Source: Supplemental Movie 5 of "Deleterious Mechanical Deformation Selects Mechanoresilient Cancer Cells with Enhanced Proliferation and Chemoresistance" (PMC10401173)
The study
The authors push suspended human cancer cells through capillary-sized constrictions in PDMS microfluidic devices, and ask which cells survive and what cell and nuclear properties go with survival.

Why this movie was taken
To watch a nuclear lamina protein in a live MCF7 breast cancer cell as it enters a 5 µm-wide constriction. Cells were transiently transfected with mCherry-lamin A/C or mCerulean-lamin B1, both labelling the nuclear lamina. The file numbering does not settle which lamin is shown: the supplement lists five movies but seven files were deposited. The caption numbered S5 covers both lamins and gives a 2 µm-wide channel opening; the S4 caption is for lamin A/C alone. There is one panel. The colour map shows relative fluorescence intensity, apparently from dark blue (low) to yellow-white (high). Dashed grey lines appear to mark the channel walls. No clock or scale bar is printed; the frame interval is not known.

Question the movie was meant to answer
How do the shape of the nucleus and the distribution and intensity of the labelled lamin behave while the cell is in the constriction?

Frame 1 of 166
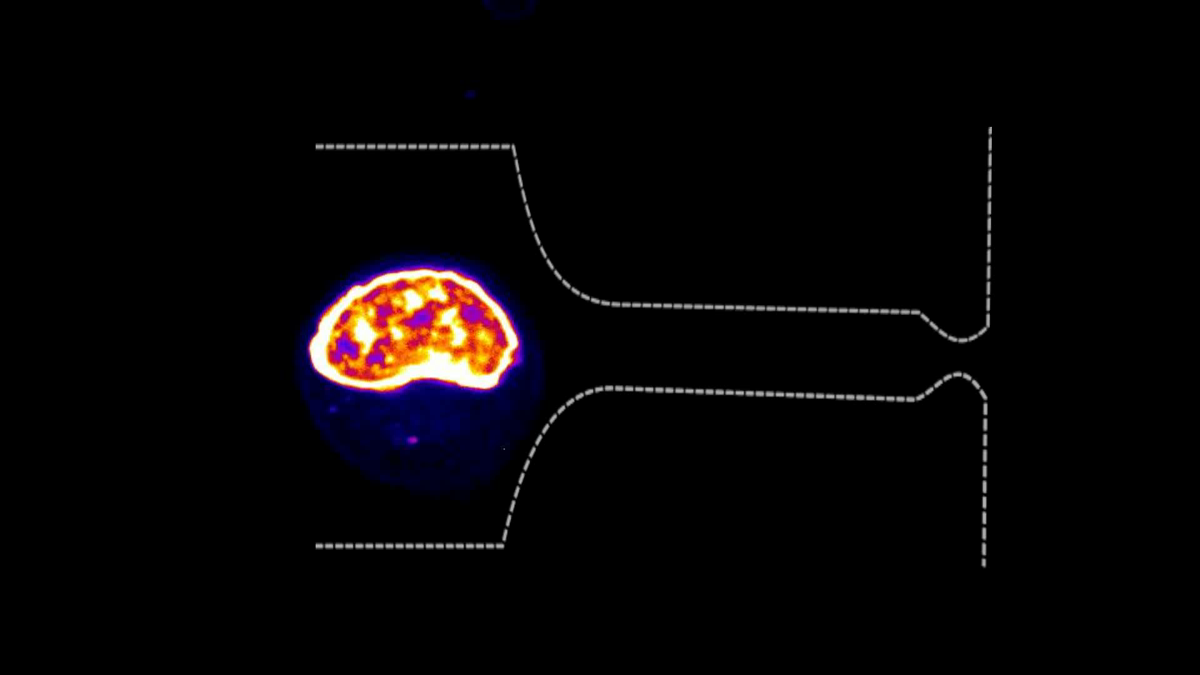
The nucleus of this suspended MCF7 cell is still unconfined, waiting at the funnel mouth. Its lamina, a meshwork of lamin filaments under the inner nuclear membrane, carries the fluorescent tag. The tagged protein is most likely lamin A/C: the single intensity-mapped panel fits that caption, and the paper's next two movies show a cell in two separate colours, as the two-lamin caption describes. In other cells, lamin A/C largely sets nuclear stiffness and viscosity under large strain, while chromatin resists small deformations. The constriction will test whether this shell stretches, folds, thins or ruptures as the nucleus, usually the stiffest and largest organelle, is forced through.

The cell is rounded, outlined by faint cytoplasmic signal, and its nucleus sits to one side. If the straight channel is 5 µm wide, the nucleus is roughly 12 by 7 µm, so it must deform to enter, and much more to pass the exit throat of about 2 µm. The lamina forms a continuous rim with no clear gap, but a dim nub of about half a micrometre sits on a small notch at its leading end, perhaps a tiny bleb or a fold. The nucleus is bean-shaped, its indented face turned toward the bulk cytoplasm, perhaps pressed by the centrosome and cytoskeleton; lamin is thickest there, probably a fold seen edge-on. Bright interior patches could be wrinkled lamina, invaginations or nucleoplasmic lamin, and the dim pockets may be nucleoli. The rim saturates the display, so modest intensity changes there could go unseen.

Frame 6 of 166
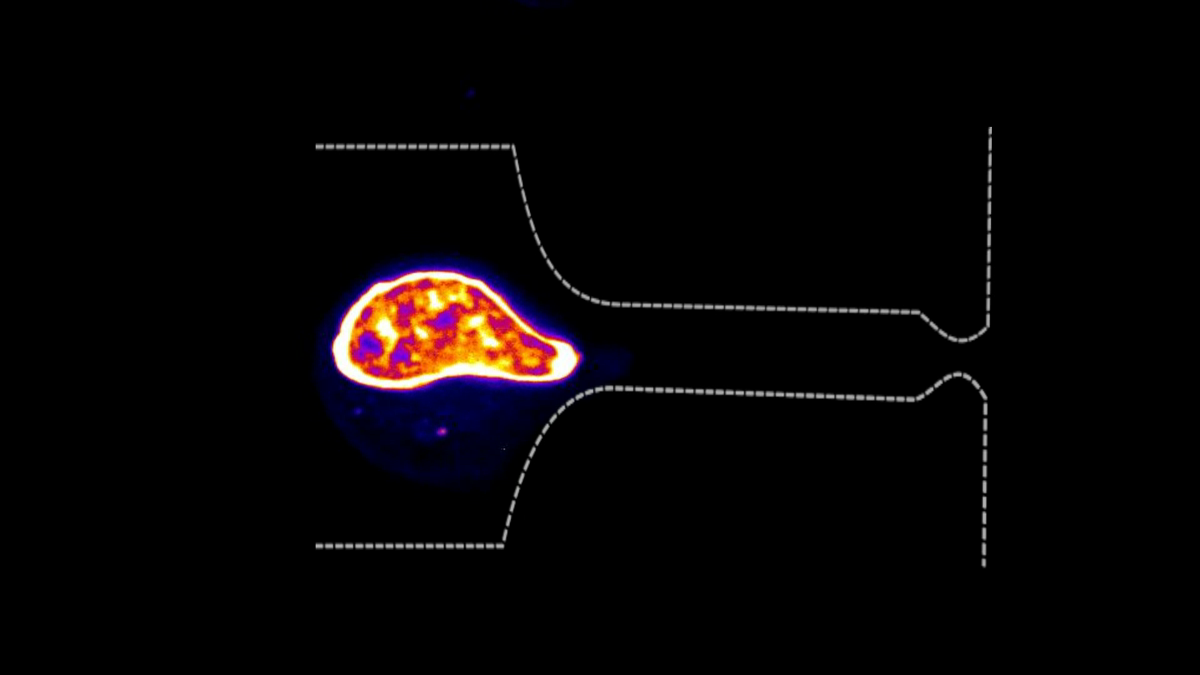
The nucleus is now being drawn into the constriction front end first, stretching rather than travelling as a rigid body. After a brief still phase, its leading end advances about three times as far as its rear. Its length rises roughly 20%, and the blunt front becomes a narrow nose. This nose is slimmer than the channel mouth and does not visibly touch the walls, so pressure and cytoplasm moving into the channel, seen as faint signal ahead of it, probably pull and shape it before direct wall squeezing. Chromatin and lamina yield locally while the rear keeps its rounded form.

The thick lamin patch on the indented face thins and the rim's small wrinkles smooth out, which supports the fold interpretation: slack envelope is probably unfolding before the meshwork itself must stretch. Interior patches also fade toward the front, though some may have left the focal plane. Lamin looks thickest at the tip, perhaps gathered or tightly curved envelope; saturation prevents calling it enrichment. The dim nub stays at the leading tip and becomes less distinct instead of growing, so it is not filling like a herniation. No gap in the lamina is visible.

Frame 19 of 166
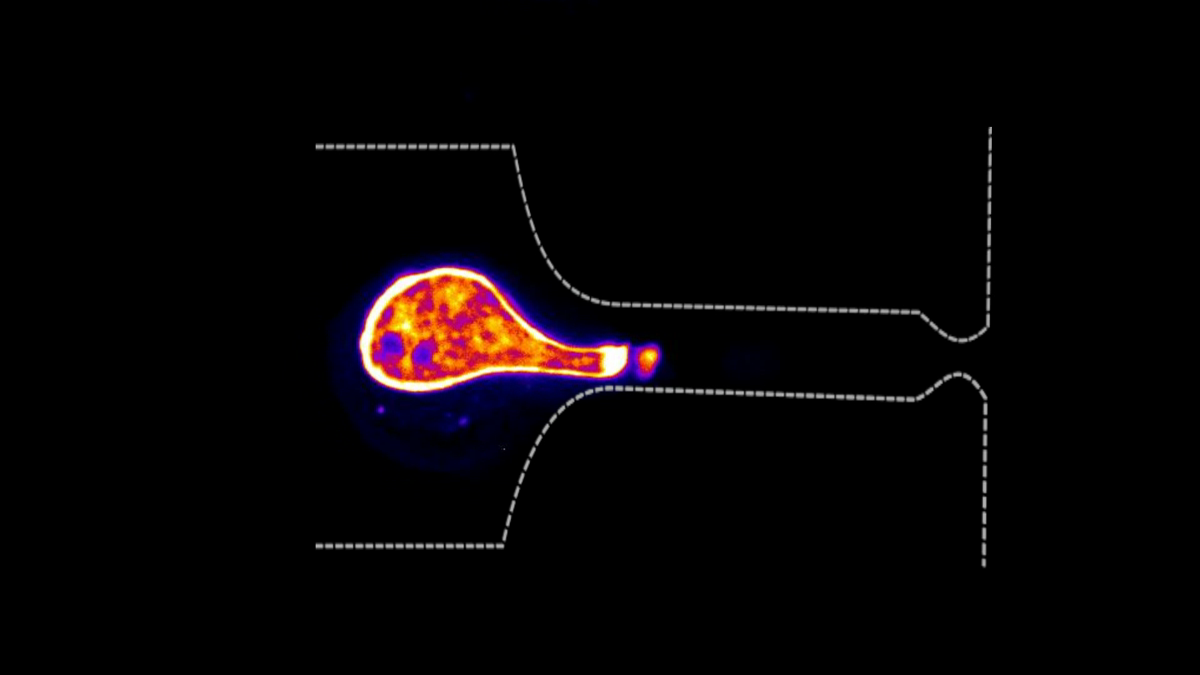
The nucleus keeps creeping into the channel, but more slowly, and lamin-positive material has now appeared just ahead of its tip. The advance decelerates, as expected of a viscoelastic body nearing a balance with the driving pressure. The nose becomes a neck of roughly 2 µm, still well short of filling the channel, so cytoplasm surrounds it and direct wall squeezing remains unlikely.

Once most of this advance is done, a small knob projects from one corner of the tip, and the next frame shows a second spot strung just beyond it. The outer spot then brightens and enlarges into a lobed body of 1–2 µm, while the tip's lamin cap turns blunt. Its start in contact with the tip fits a nuclear bleb or herniation filling through a weak point, its connection dim because lamin is sparse there. A separate fragment or lamin aggregate moving into focus is also possible; rupture is not shown.

Bright interior patches even out, supporting unfolding, while two dim pockets travel with the rear, as nucleoli would. Faint signal far down the channel suggests cytoplasm is running ahead.

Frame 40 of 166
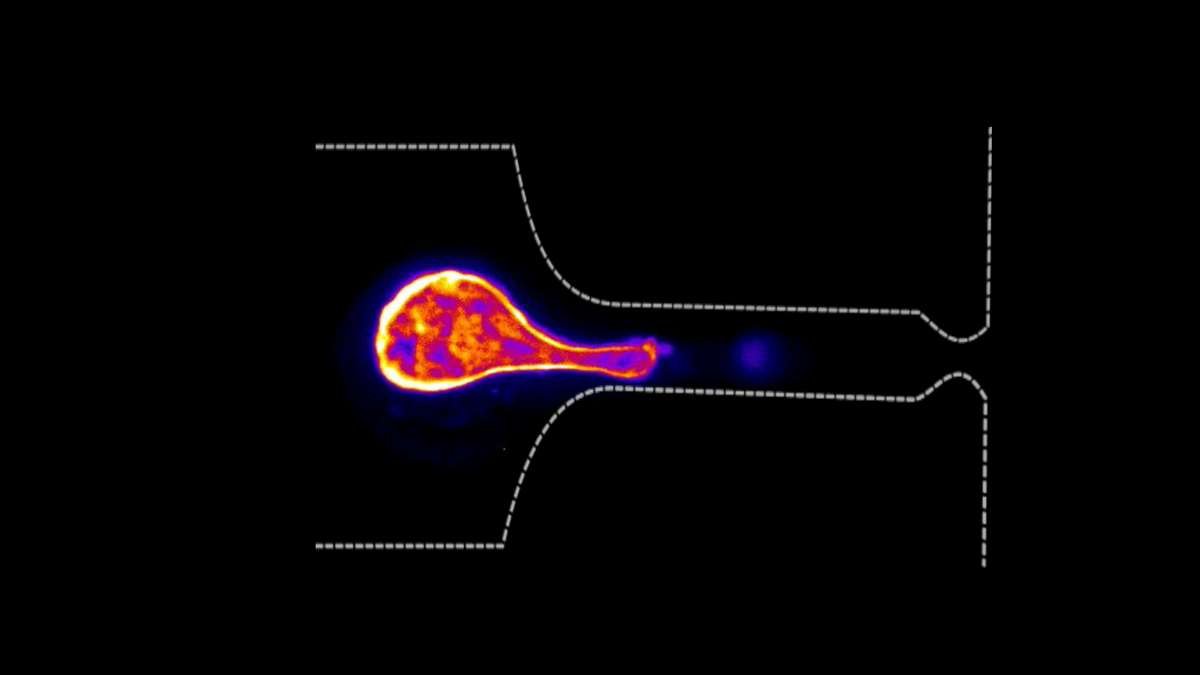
The nucleus is still creeping inward, mostly by stretching: its tip gains nearly 2 µm and its rear about half that. The neck thins, while the leading end rounds into a small bulb, as if nuclear contents are being pushed forward into a tip with room to swell.

The thick lamin cap at the tip shrinks to a thin rim, and this happens early, as the bulb forms. That supports the cap having been gathered envelope, now probably unfolded to cover new surface. Lamin signal also falls in the bulb's interior and, more mildly, across the whole nucleus; bleaching or focus could explain the general loss, but less easily the stronger loss at the tip.

The lobed body ahead briefly enlarges, then fades, leaving a small stub at the tip. A bleb could have drained or collapsed, but a fragment leaving focus fits equally, so the bleb reading is weaker. The distant signal I attributed to cytoplasm now looks rounder and brighter, so it may be a separate, out-of-focus lamin-containing body.

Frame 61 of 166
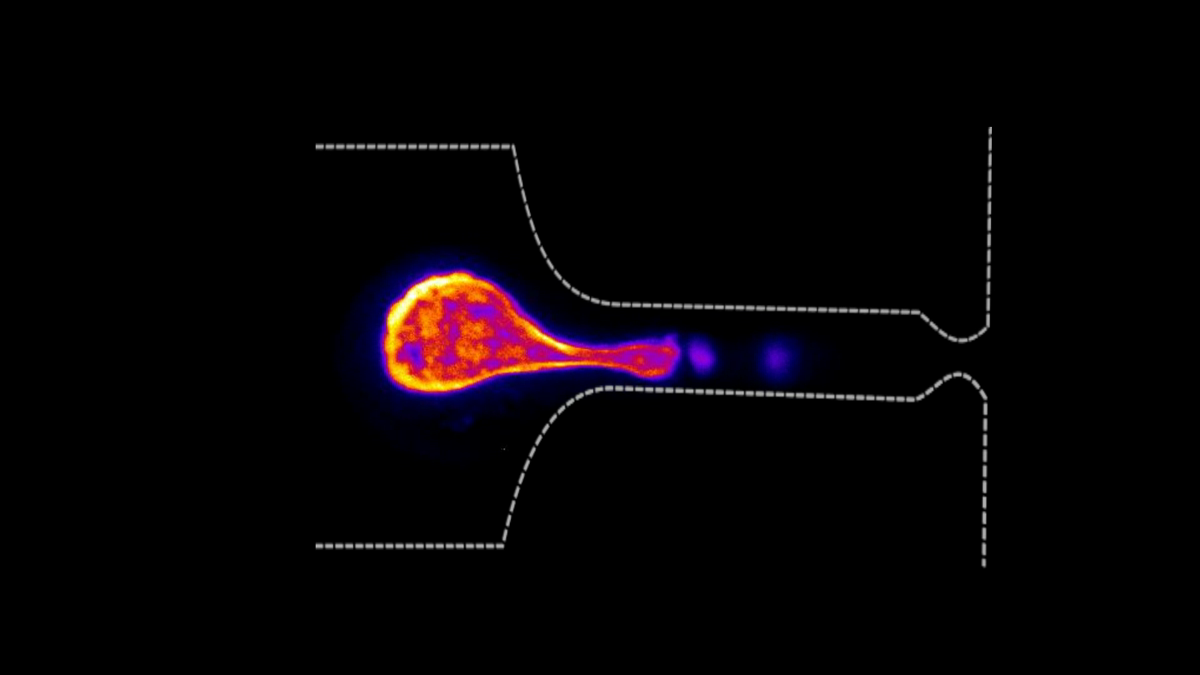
The nucleus is still creeping in by stretching: its tip advances a little over 1 µm steadily, while its rear gains about half that, mostly late. The neck narrows until its two lamina walls nearly merge, probably squeezing chromatin locally, yet the leading bulb persists beyond it.

The stub becomes a separate-looking spot, gains a second lobe, then rounds into one body of 1–2 µm. Its regrowth argues against the drained-bleb reading in my last note; material shifting through focus is likelier. A dim gap separates it from the tip, so it could be a fragment or a bleb on an unseen, lamin-poor stalk. The distant body advances about as far as the tip, so both are probably carried in this cell's leading cytoplasm.

Lamin signal along the rear rim drops out of saturation, through stretching, bleaching or focus. In the bulb, the rim fades while the interior brightens, more like a changed optical section, perhaps grazing the envelope, than lamin loss. Rupture is still not shown.

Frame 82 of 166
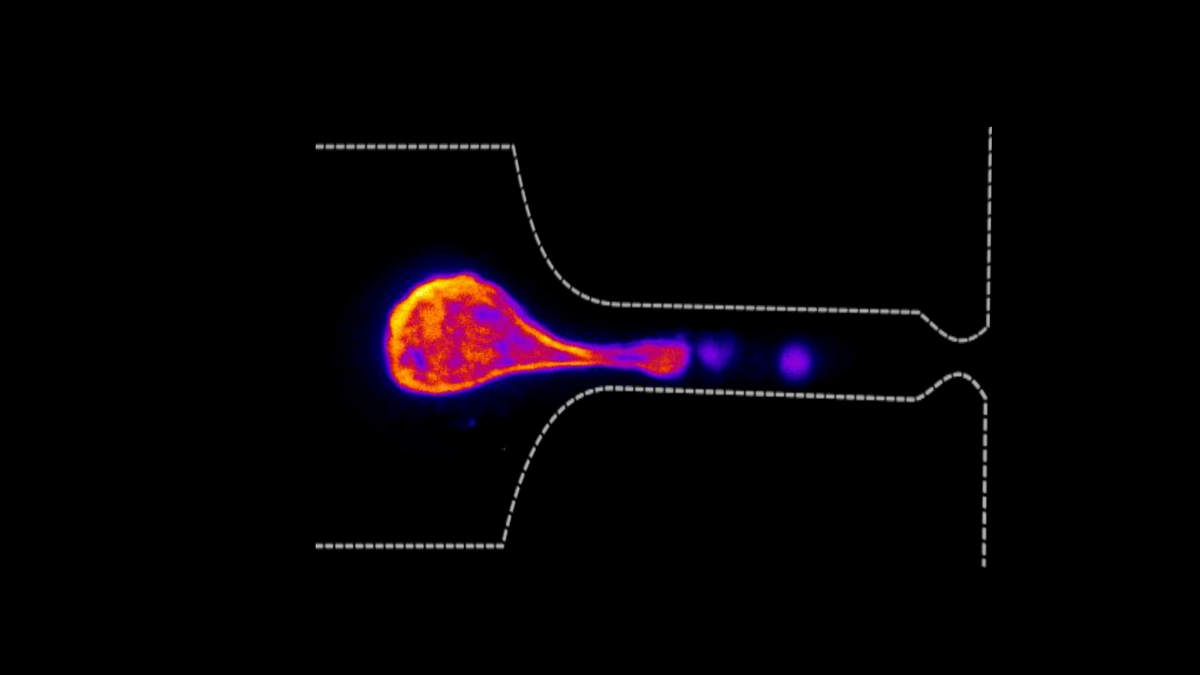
The nucleus is close to stalling. Its tip gains well under 1 µm and its rear only about a third of that, so the small remaining advance is still stretch. The neck holds at roughly 1 µm instead of thinning further. This fits a nucleus whose slack envelope is largely used up, with taut lamina and compacted chromatin now probably resisting the driving pressure, though that pressure is not shown.

A dim core now separates the two lamina walls just behind the bulb, so the neck is probably still an open tube of nucleoplasm and chromatin there, not pinched shut. Rear rim signal falls further while the bulb stays bright; uniform bleaching alone would not explain this, but redistribution and focus remain possible.

The near body rounds, then becomes lobed and dimmer, while the distant one sharpens and brightens late, fitting movement through focus. The distant body moves about 1.2 µm, more than twice as far as the tip, and stops about two thirds of the way through, while the tip is still inching forward. It is therefore probably carried in cytoplasm rather than attached to the nucleus. The main lamina shows no clear gap.

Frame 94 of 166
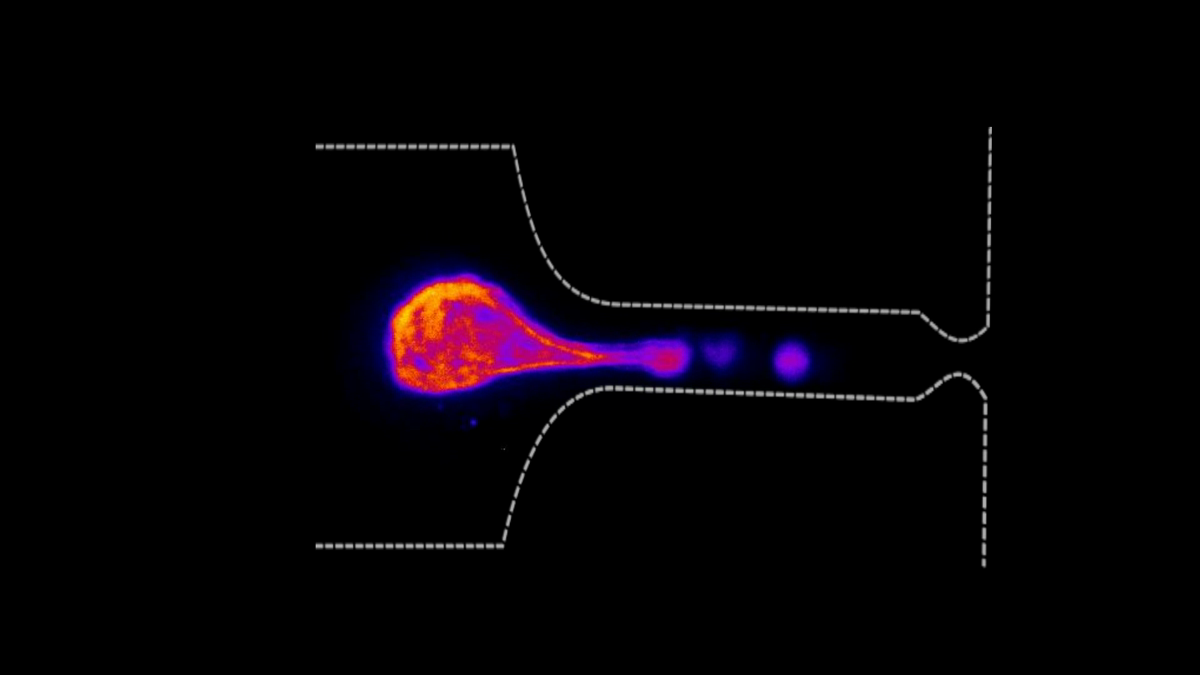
The nucleus has now essentially stalled, with resistance from its stretched lamina and compacted chromatin roughly balancing whatever force drives it inward. The tip and the rounded rear hold position, and the neck stays at about 1 µm without snapping or springing back. A steady external pressure would produce this plateau, but so would a pressure drop followed by very slow recoil.

Lamin signal barely changes for most of the interval, then falls abruptly at the end along the neck, bulb and rear rim. The near body dims too, yet the distant body stays bright and a small cytoplasmic spot beside the rear brightens. Such uneven, sudden change fits a focus shift better than bleaching or lamin disassembly. The bulb's rounder, smaller look may share that cause.

The distant body drifts back by about 0.3 µm while the tip stays put, supporting a lack of rigid attachment and suggesting that forward cytoplasmic movement has ceased. No lamina gap is visible.

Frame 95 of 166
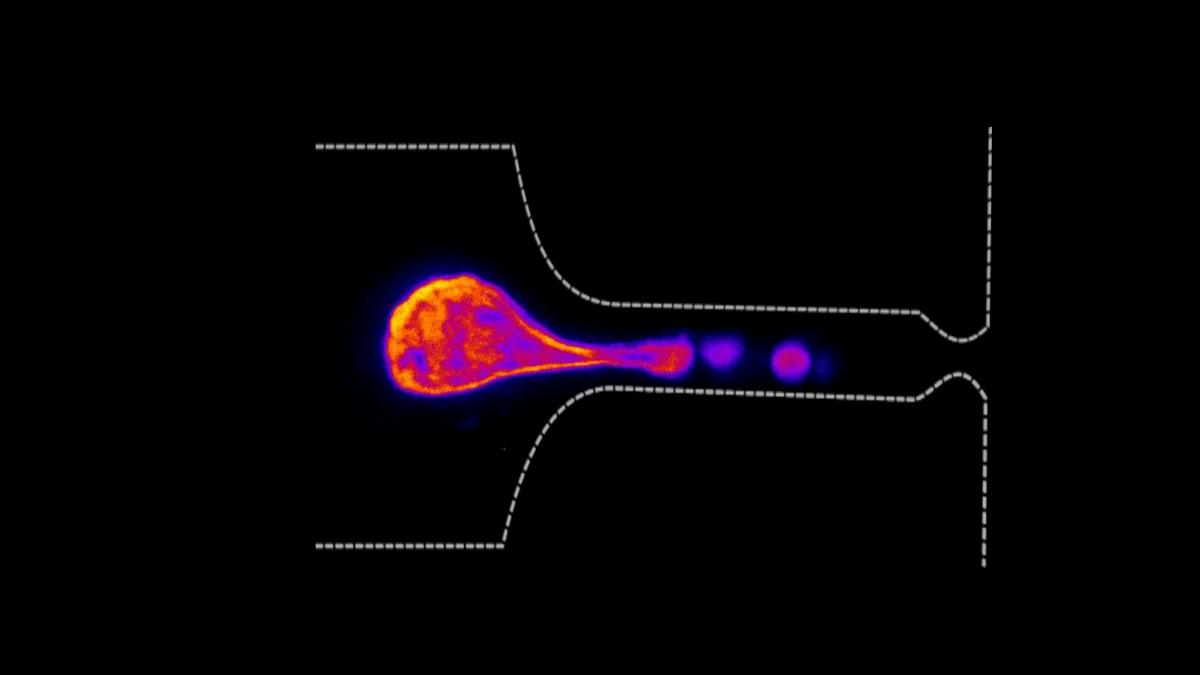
The nucleus remains stalled in the same stretched shape, and its lamina recovers the signal it had just lost. In a single frame, lamin brightens again along the rear rim, neck and bulb, while the tip and rear stay essentially in place. Disassembled lamin would be unlikely to rebuild this quickly and evenly without any change in nuclear shape, and bleaching would not simply reverse, so the previous dip was most likely a brief focus shift. The small cytoplasmic spot beside the rear fades as the lamina sharpens, which fits the two lying at different depths.

The bulb regains its broader, less even outline and the neck its dim core, so the rounder bulb noted earlier was probably optical too, and the neck still looks open. Both bodies ahead brighten without moving appreciably, and a faint spot appears beyond the distant one, perhaps a further lamin-containing body coming into focus. The main lamina shows no clear gap.

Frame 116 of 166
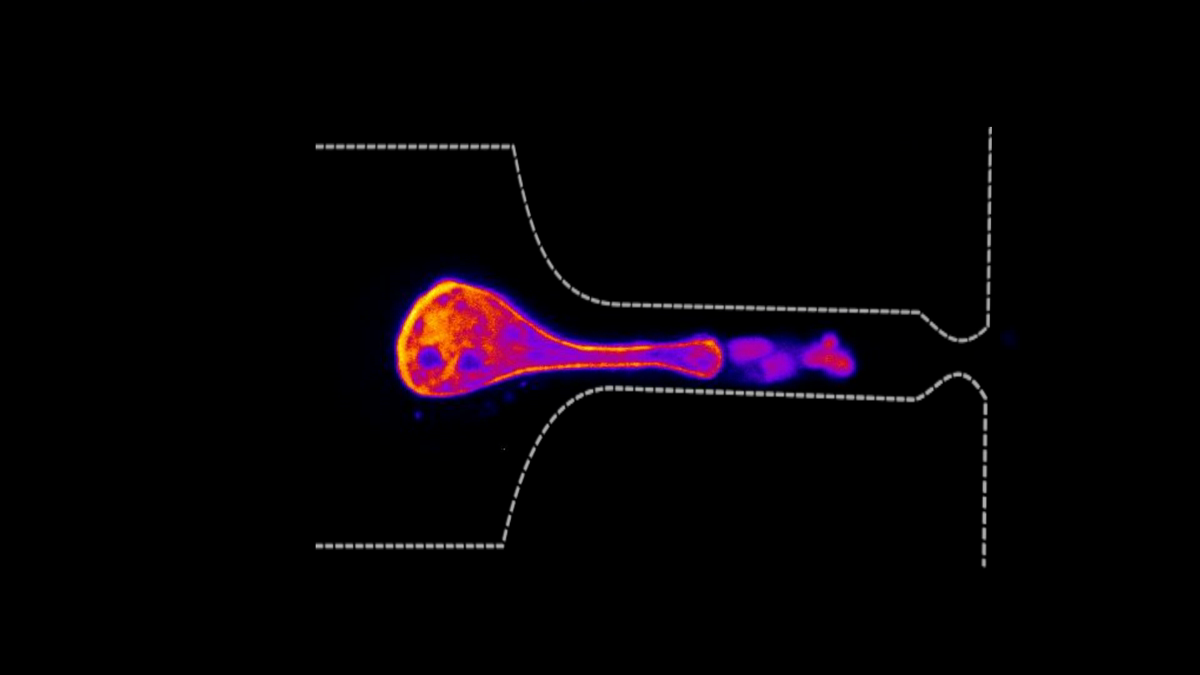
The stalled nucleus is now moving in again, and its neck is filling rather than thinning. The tip and rear hold still at first, then speed up together. The tip gains about 1.5 µm and the rear roughly half that, so the nucleus both stretches and begins to travel. The nearly merged neck walls separate into an almost parallel tube of about 1.5 µm, making the bulb less distinct. Pure pulling would thin the neck, so nucleoplasm and chromatin are probably flowing in from the rear. Increased pressure or yielding of lamina or cortex could restart this; my view that the envelope was nearly out of slack now looks too strong.

An early focus change sharpens a continuous lamin rim and two round pockets, supporting nucleoli. It also resolves the bodies ahead into lobed clusters, so the single round bodies I described were partial views. They advance almost as far as the tip, without a visible link: micronuclei, nuclear lobes or lamin aggregates all remain possible. Rupture is still not shown.

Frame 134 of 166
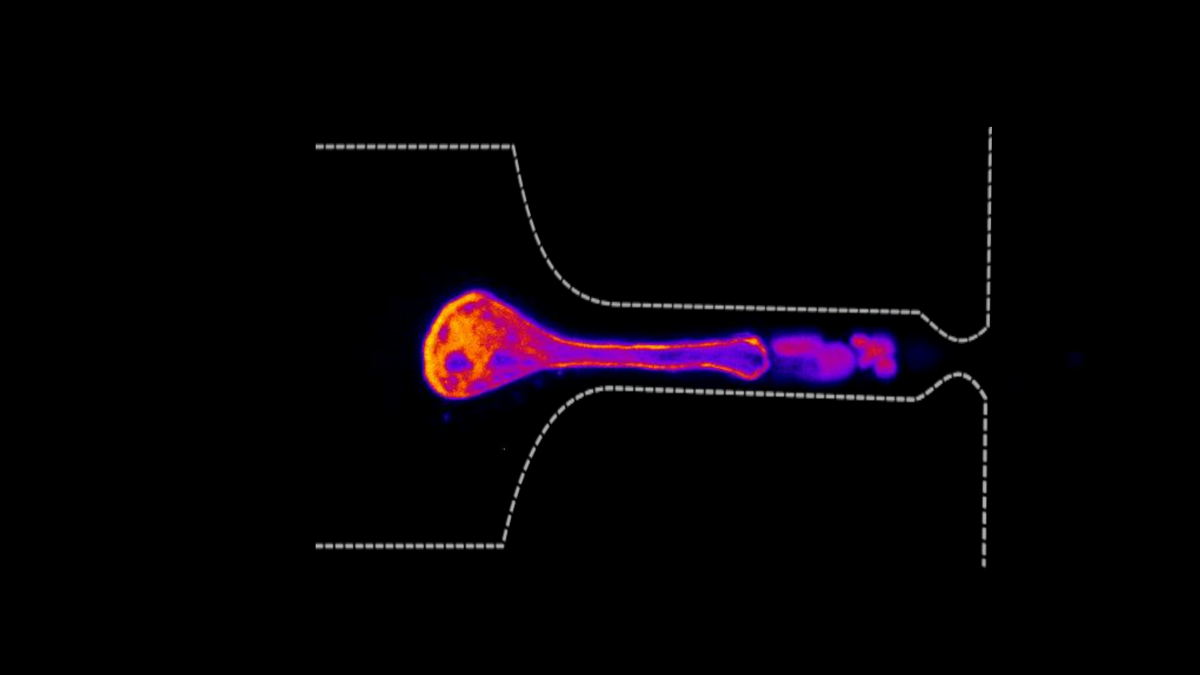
The nucleus is now feeding steadily into the channel, increasingly by transport rather than stretch. Its tip gains nearly 3 µm and its rear more than half that, so length grows only about 6%. The rear reservoir shrinks while the neck lengthens without thinning, supporting nucleoplasm and chromatin flowing forward. The presumed nucleolus nearest the neck is drawn out along that flow; the rear one stays rounder.

The front flares to almost 3 µm and turns angular, with a dimmer interior and less even rim. Lamina probably spreads over new surface there, though focus could contribute; no clear gap is visible.

The near cluster closes on the distant one, which slows late as it approaches the narrow exit while the tip keeps advancing. Crowding of cytoplasm at the exit could explain this. A faint spot beyond the exit moves about 4 µm onward, suggesting that the cell's leading cytoplasm has already passed through, although its edge is unseen.

